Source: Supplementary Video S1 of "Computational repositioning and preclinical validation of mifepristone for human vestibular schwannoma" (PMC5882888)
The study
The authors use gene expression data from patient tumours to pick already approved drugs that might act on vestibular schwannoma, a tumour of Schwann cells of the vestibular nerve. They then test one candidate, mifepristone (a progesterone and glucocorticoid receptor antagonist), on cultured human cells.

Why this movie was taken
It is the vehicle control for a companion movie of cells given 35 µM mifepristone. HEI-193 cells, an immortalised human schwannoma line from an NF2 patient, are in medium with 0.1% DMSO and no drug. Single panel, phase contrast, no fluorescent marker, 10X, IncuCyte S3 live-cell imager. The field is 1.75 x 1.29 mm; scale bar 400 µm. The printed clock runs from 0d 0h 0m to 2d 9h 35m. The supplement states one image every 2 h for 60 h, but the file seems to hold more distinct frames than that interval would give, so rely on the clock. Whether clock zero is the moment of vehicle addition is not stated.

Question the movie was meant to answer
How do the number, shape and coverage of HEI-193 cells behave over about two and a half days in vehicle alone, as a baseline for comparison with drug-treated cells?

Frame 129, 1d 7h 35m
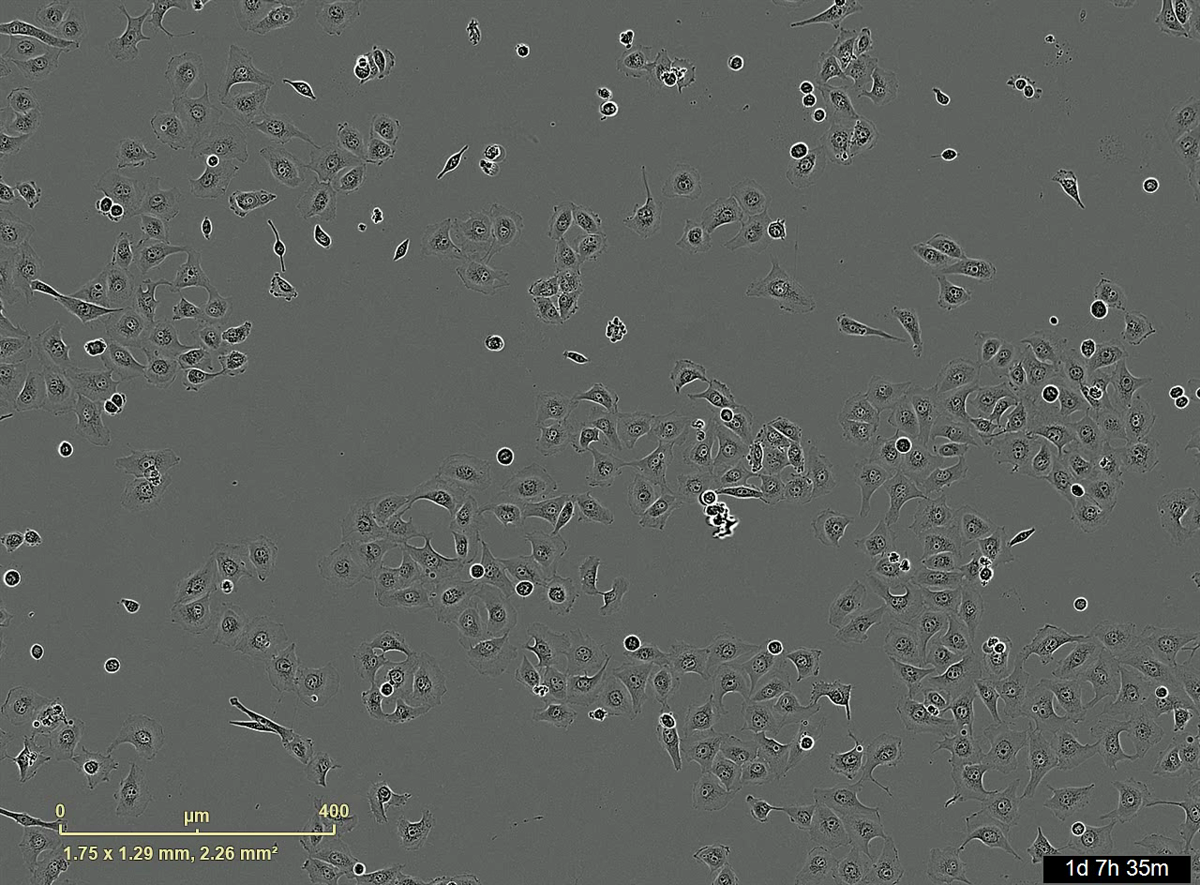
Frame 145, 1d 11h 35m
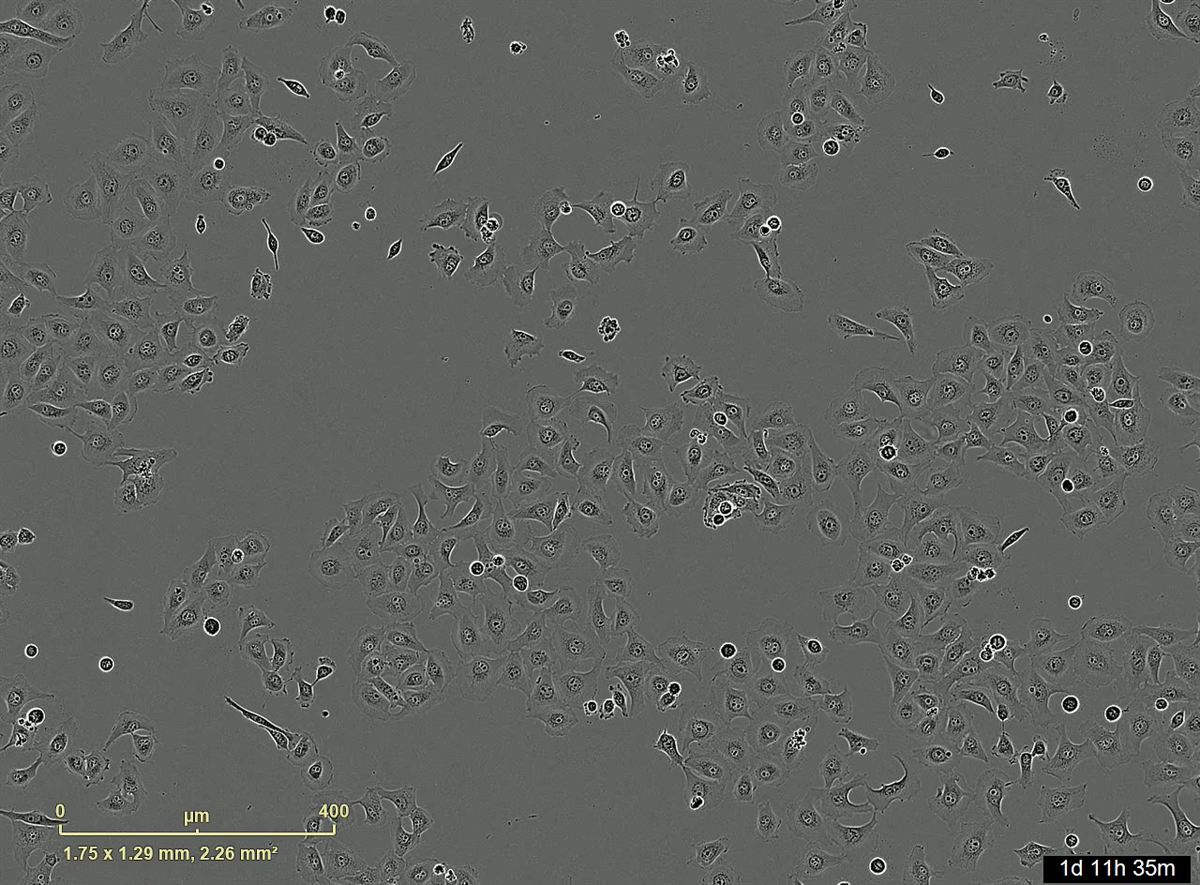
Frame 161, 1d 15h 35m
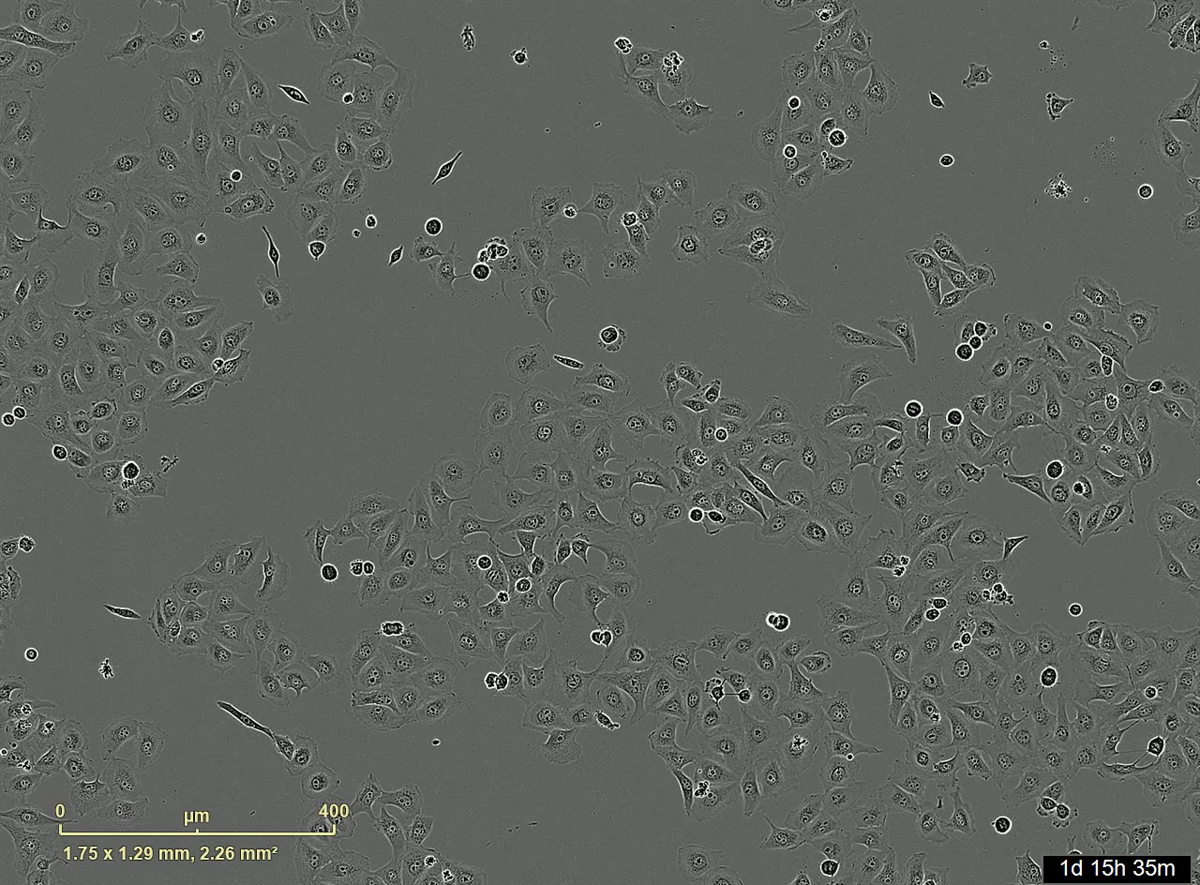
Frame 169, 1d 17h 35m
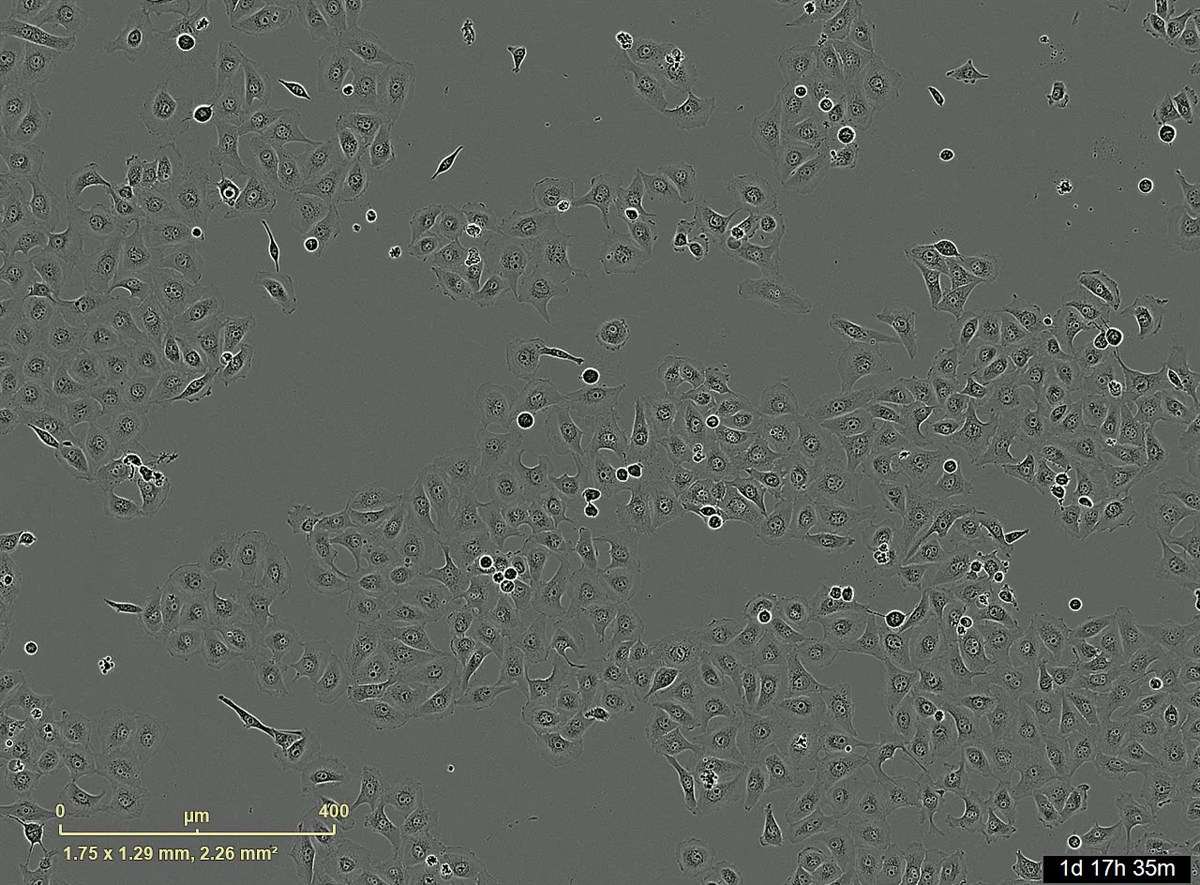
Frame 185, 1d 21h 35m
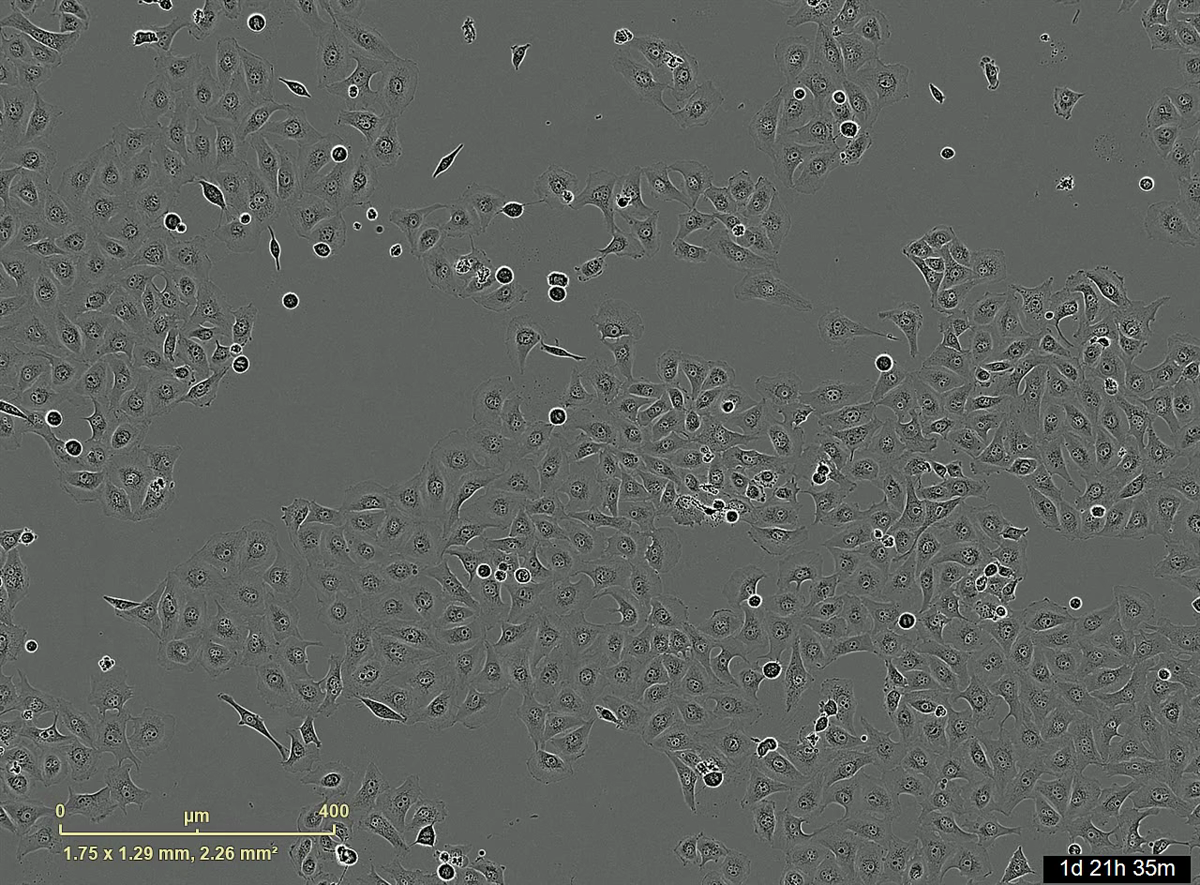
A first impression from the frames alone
One spot stays abnormal for more than a day: still spindle, blebbed clump, lace-edged patch with round cells, then granular patch. Seen: the blebbed clump that replaces a long-immobile spindle at 1d 7h 35m, the ruffled patch carrying round cells at 1d 11h 35m, the round cells still there from 1d 13h 35m to 1d 17h 35m, and the granular patch from 1d 19h 35m-1d 21h 35m to the end all lie at nearly the same place relative to their neighbours. The notes treat the clump and the late granular patch as separate events. Inference: this could be one persistent focus rather than two chance deaths. Possible causes are dead material that neighbours repeatedly crawl over and try to clear, an abnormal or multinucleate cell that keeps failing division, or a point where sheet flows converge and push cells out. Adhesive debris on the plastic is a simpler alternative.

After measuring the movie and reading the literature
One spot keeps dead-looking remains for 26 hours
At one place in an untreated sheet of human schwannoma cells, a still, spindle-shaped cell gave way to a blebbing clump, and round, dead-looking bodies were seen there in all 14 images over the next 26 hours, with no sign of extra cell rounding close by.

Three things cannot be tested in this movie: whether the cells died, whether the bodies are the same from image to image, and whether neighbours took them up. There is no marker and images are 2 h apart. The finding rests on one site.

The first reader asked whether a blebbed clump at 1d 7h 35m and a later granular patch are one persistent focus. The place does stay abnormal. A spindle-shaped cell sat there from the start, within a few pixels in 15 of 15 images to 28 h, though several matches are weak. At 30 h it was shorter; at 31.6 h a bright blebbed clump stood in its place. Round bodies follow: a pair can be seen in 9 of 9 images from 35.6 to 51.6 h, and a granular cluster remains in the later ones. An automatic detector found a bright-rimmed dark body in 13 of 14 images.

This is unusual for the field. Of 87 bright objects present at 31.6 h, only this one had an object nearby in all 13 later images; the next eleven largest had 0 to 9. I therefore drop my earlier suggestion that other clusters in the movie behave in the same way. The drug-treated movie has two lasting bodies or pairs but not the full sequence.

Evidence also limits the single-focus reading. Bright area fell fourfold by 41.6 h and rose again. At 45.6-47.6 h a lobed body and a large round cell appeared, while a three-lobed body about 60 px away was lost from view. The late patch is probably of mixed origin.

The idea of a centre that pushes out cells or spreads death is not supported: new round objects numbered 5 at 30-60 px against a control mean of 5.8, and 8 at 60-100 px against 12.4. Within 30 px the existing bodies hide new ones, so nothing can be said there. A failed division is unlikely, since the patch resolved into separate flat cells. A trigger from plate handling at the clock step cannot be excluded, although the spindle had already shortened.

The best reading, at about 70%, is dead-cell remains that stayed attached, with later additions. The paper gives population measures only. The nearest work shows Schwann cells slowly processing added necrotic bodies and astrocytes gathering corpses. What is left as new is a single unlabelled example in a schwannoma line, of low interest.

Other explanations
1. Late patch built by separate debris that merged with the first remains (about 30%, overlaps with the best explanation). Seen: a three-lobed body about 60 px above is present to 45.6 h and not at 47.6 h, while lobed material lies near (712-720,490). Against as sole cause: bodies at the site in every intervening image. The join was not tracked.
2. Extrusion point or spreading death (about 8%). For: bright area rises again after 41.6 h; new large round cell at 47.6 h. Against: no excess at 30-60 px (5 against 5.8) or 60-100 px (8 against 12.4). Not excluded within 30 px, where the test is half masked.
3. Abnormal or multinucleate cell failing division (about 5%). For: lace-edged patch at 35.6 h seems to hold several nuclei. Against: separate flat cells by 37.6-39.6 h (by eye).
4. Inert debris on plastic (about 5%). Against: the place held a spindle from 0 to 30 h; bodies change arrangement between images.
5. Handling effect at the clock step (about 5%). For: clump first seen in the first image after it, with a 17.5 px jump. Against: spindle shortened and shifted already at 30 h. Not excluded as a trigger.

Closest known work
Nearest: PMC7642263 (opened, passages). Schwann cells engulf necrotic bodies, imaged on an IncuCyte at 10x every 30 min; trafficking is slow (22-23.5 h against 2 h in macrophages). Same: related cell type, day-long time scale. Differs: added, labelled bodies and proven uptake.
PMC3312890 (opened, passages): astrocytes gather and engulf whole dead cells; ingested material appears stored. Differs: scratch-injured brain cultures, uptake proved by microscopy.
PMC12528690 (opened, passages): dying cells leave adherent membrane footprints at the death site. Differs: fine remnants, not whole bodies.
PMC5712531 (listing only): uptake of dead cells by non-professional phagocytes known for decades.
Left as new: only that one such lasting site occurs spontaneously in vehicle-treated HEI-193 cells. Uptake, the known part, is untested here.

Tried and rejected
- My first rounding test (6 within 60 px against 7.6) was biased, because an occupied site hides new objects. Repeated by ring with the eligible area counted; the conclusion holds only beyond 30 px.
- Random-roll null shows that objects persist in place, not that bodies are the same or dead. Some of its other long-lasting spots are living spindles, such as (452,159) before 47 h and (299,82).
- 'Many clumps do this' rejected: 1 of 87 lasts throughout.
- 'Bodies move with neighbours' dropped: not measured.
- 'Immobile spindles end in death': besides this one, 1 of 2 looked at became a round body; no rule.
- Loss of objects at the clock step: retention 0.23 in S1, but other steps give 0.20-0.28, so no special loss shown.
- Repeated frames and stage drift as source.

